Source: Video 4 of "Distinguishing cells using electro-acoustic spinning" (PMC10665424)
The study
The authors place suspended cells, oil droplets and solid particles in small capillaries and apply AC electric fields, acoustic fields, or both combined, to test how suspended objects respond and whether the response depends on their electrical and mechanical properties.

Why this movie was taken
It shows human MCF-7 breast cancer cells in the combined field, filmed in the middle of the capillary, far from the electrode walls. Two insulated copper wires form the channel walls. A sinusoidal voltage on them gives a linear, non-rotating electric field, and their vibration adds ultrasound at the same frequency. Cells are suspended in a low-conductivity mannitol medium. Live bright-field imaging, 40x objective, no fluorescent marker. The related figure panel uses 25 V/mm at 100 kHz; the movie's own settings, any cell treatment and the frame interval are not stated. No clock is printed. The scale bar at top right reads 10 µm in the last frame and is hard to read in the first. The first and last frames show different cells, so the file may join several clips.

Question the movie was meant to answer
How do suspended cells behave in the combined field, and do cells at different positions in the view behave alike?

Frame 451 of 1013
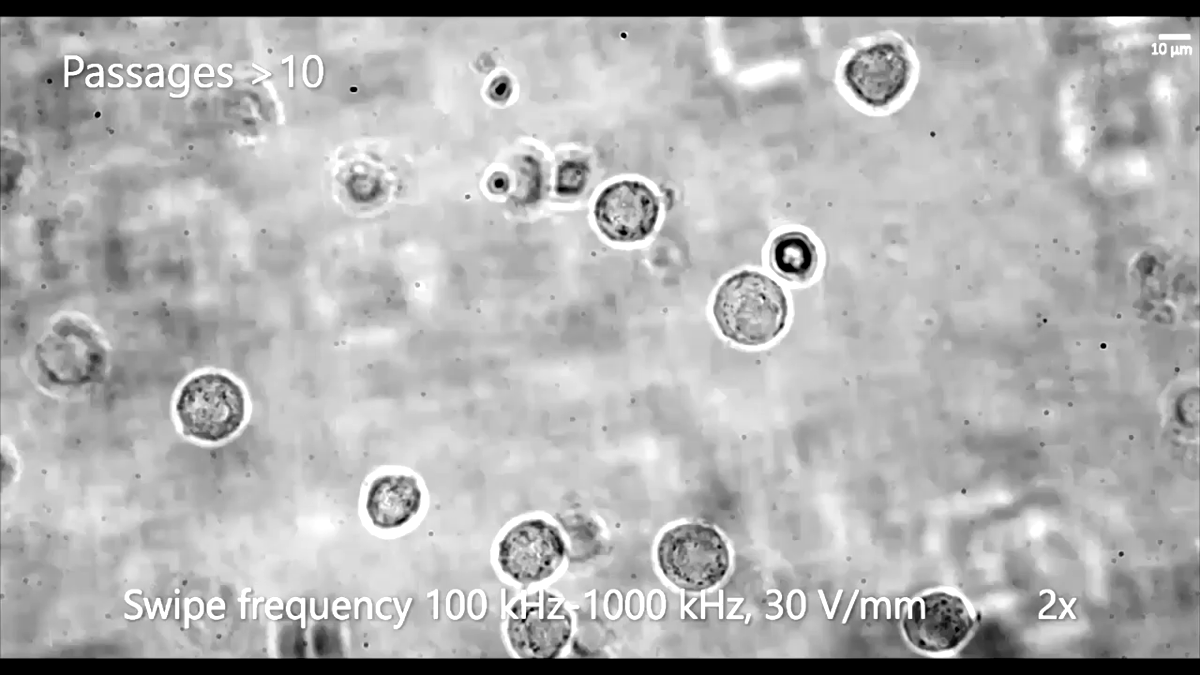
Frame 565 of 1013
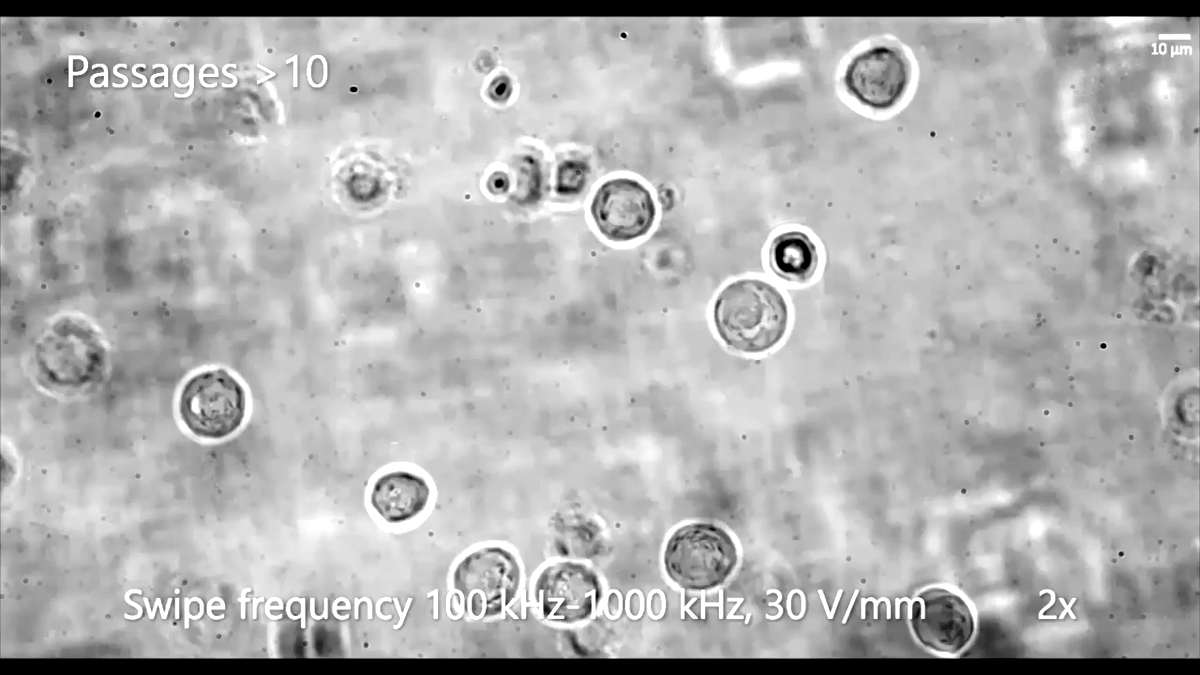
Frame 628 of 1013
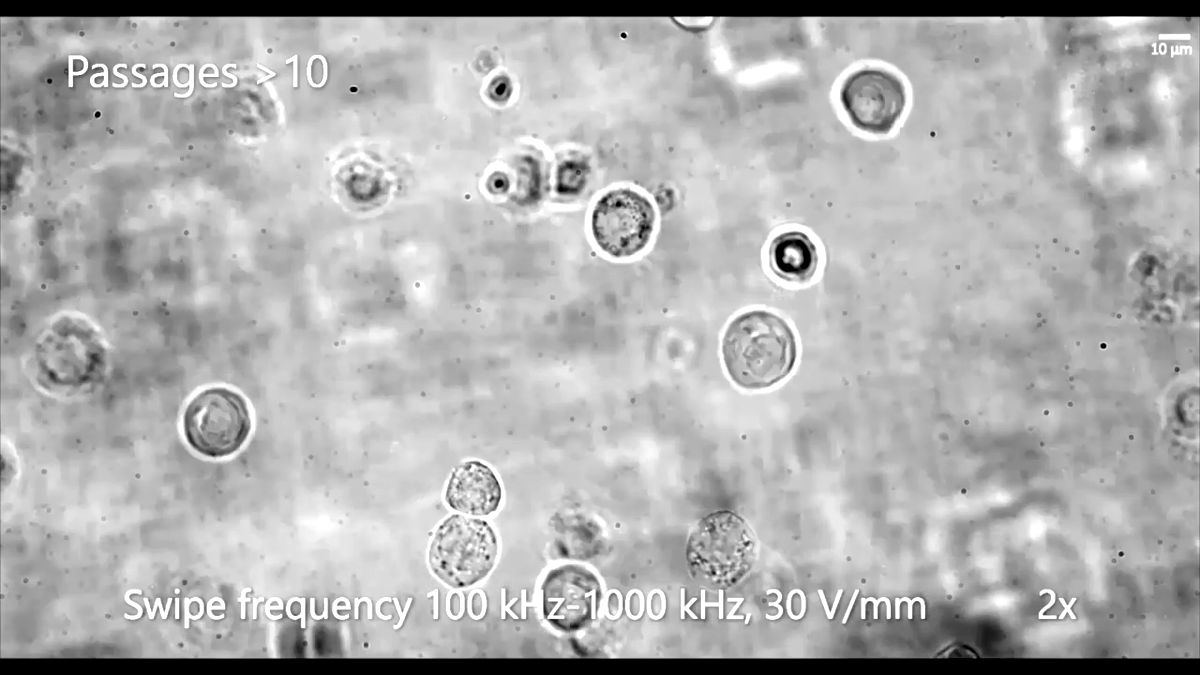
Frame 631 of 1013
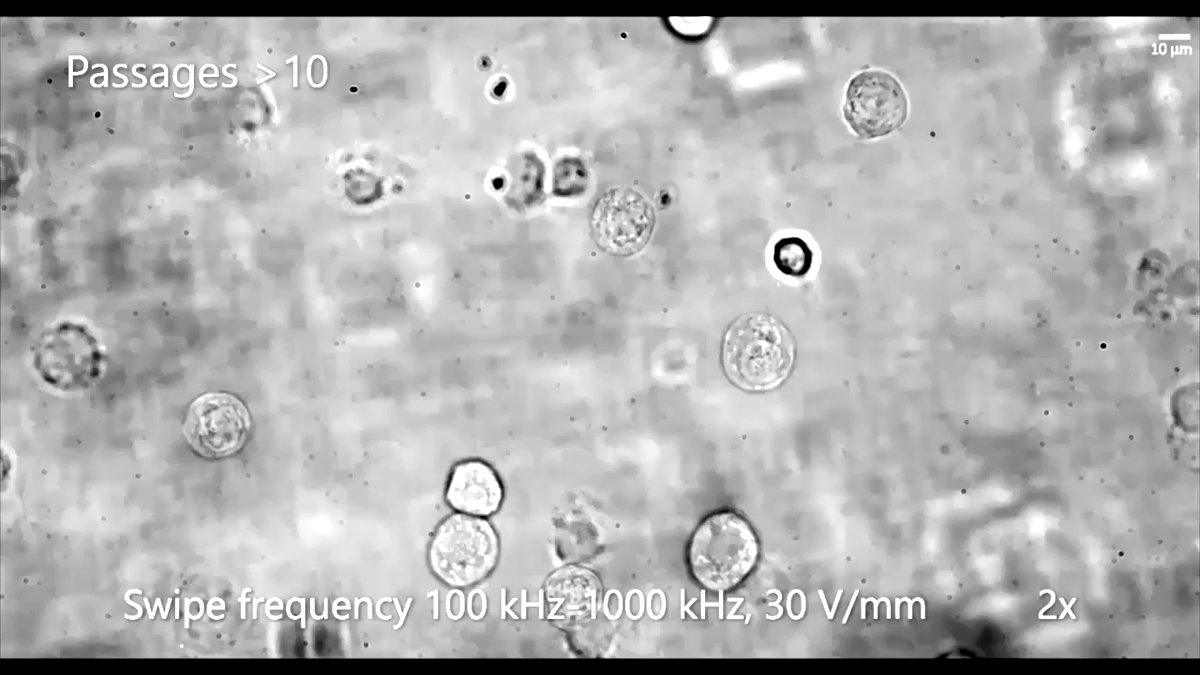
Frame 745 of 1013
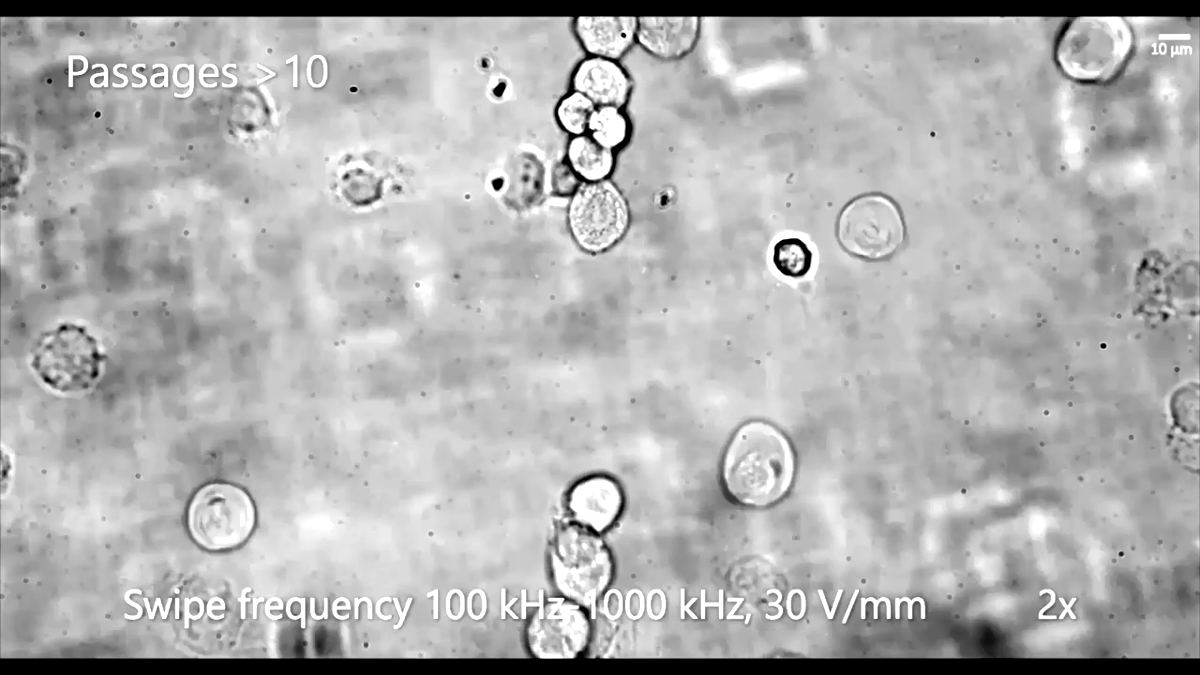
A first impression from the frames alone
Lower cells lose their bright rims one after another, around spin arrest, while a fixed cell keeps the same focus. Seen: the lower-right cell has lost its bright halo by frame 610. The lone cell and the joined pair lose theirs by 628, when their spin has stopped. The left, upper and large cells keep their halos until the refocus near 631. The fixed blurred cell at the left looks the same from 391 to 628, so a focus change cannot explain these early losses. The lone cell stops without a sharp partner. Inference: cells nearer the lower edge may have been moved out of their original layer into one where the torque is weaker, so a change of depth could link spin arrest to position. Membrane permeabilisation, with loss of internal refractive index, is the rival. After refocusing, these cells look strongly refractile, which favours a depth change.

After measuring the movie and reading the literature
Some spinning cells leave their original depth
A few cells in this view lose their bright rims because they probably move to a different depth from their neighbours, but the movie cannot show whether that move is what stops them spinning.

The needed test, spin against calibrated depth, cannot be run on this movie, and one test came out against my first report: the left cell's rim does not keep changing after the refocus. I withdraw the claim that a cell was seen to cross depth at unchanged spin.

The clip shows MCF-7 cells, passage above 10, spinning under a frequency sweep. The first reader saw lower cells lose their bright rims before a refocus at 631 while a fixed cell stayed the same, and proposed that a depth change links position to arrest.

Rim loss is real in fewer cells. Three of nine lose much of the rim (lone, small, corner), two lose some (partner, large), four keep it, among them another low cell. The pair is not rimless at 629. The fixed-cell control is weaker than it looks, because most of its pixels are simply copied between refreshes 30 frames apart.

A depth difference remains the best reading. At 631 three of three measurable rim-losing cells flip to a dark rim, while five of five others come near focus. The strong contrast speaks against leaky cells. That the cells moved apart during 601-631 is inferred, since all had halos at 601.

Whether depth stops the spin is open. For it: the stopped lone cell has a wider dark rim (10-12 pixels) than the spinning left (6-8) and large (5-7), so it is further from focus. Against it: the upper cell slowed from 12.0 to 2.75 degrees per frame with its halo intact, and left and large, on the same side of focus as the lone cell, spin at 12-14.5 and 7.5-10.8. The lone cell also still turned while its rim was fading, which fits a gradual shift as well as an unrelated cause.

Other causes are at work. Four of four upper and left-side cells start to drift after 601, suggesting a frequency step. Small stops on touching its partner and upper when a cluster arrives. Three of three remaining spinners slow together at 741-765; Fig. 4b shows spin collapsing near 1000 kHz. Frequency is not printed, so these causes are inferred, and the lone cell's stop is unexplained.

Figs 1-4 and the text read do not mention depth. Self-rotation, migration and chaining in linear AC fields are known (PMC3988152). What is left is small: cell-by-cell depth separation, and one isolated cell that stops.

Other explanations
1. Slow refocus hidden by compression, acting on cells already at different depths: about 15%. For: the fixed cell is not informative between 601 and 631; the jump falls exactly on a refresh frame; large (-26%) and left (-9%) also fade a little. Against: turning cells are re-recorded yet 4 of 9 keep rims to 629, and the fixed cell can update between refreshes (4.5 at 633).
2. Leaky membranes: about 5%. Against: after 631 the lone, small and partner cells have the strongest contrast (3 of 3). No dye, so partial leakage is not excluded.
3. Depth shift weakens torque: about 20%, evidence both ways as above. It would need spin against calibrated depth.
4. Position near the lower edge: weak; the fourth low cell keeps its rim (1 counterexample). Wires are not in view.
5. Contact or chaining stops spin: fits small and upper (2 cells), not lone, which has no sharp partner; a partner out of focus is not excluded.
6. Splice at 631: possible; cells continue from near the same places.

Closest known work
PMC3988152 (opened, passages) is nearest: human cells in irrotational AC fields self-rotate, move by positive dielectrophoresis to electrode edges where they stop moving, and form pearl chains. Differs: on-chip electrodes, no added ultrasound, no depth in the passages read.
PMC3540069 (opened, passages): cells move to new places when frequency changes and spin there; lateral, non-uniform field.
PMC10665424 (source, opened): same movie, spin against frequency only.
PMC3755225 (listing only): dielectrophoretic levitation of cells; no spin in the text shown.
Left as new: only that depth separation occurs cell by cell in the electro-acoustic device, and that one isolated cell stops without visible contact.

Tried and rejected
Withdrawn: continued depth shift of left after 631 with unchanged spin, refuted by the better-centred fit. The outline segmentation of a check leaked for left, large, upper and lone, so its rim values are not used. First tracks lost small and lone, rebuilt with hand anchors. First post-631 rotation pass had low correlation, redone at 0.63-0.99. Partner's spin unusable. Top-right's rim is uneven (-39 to -84) and not used as depth evidence. Frame-difference peaks at 601 and 661 are refresh frames, not events. Not possible here: micrometre depth, up or down, frequency per frame, membrane state.

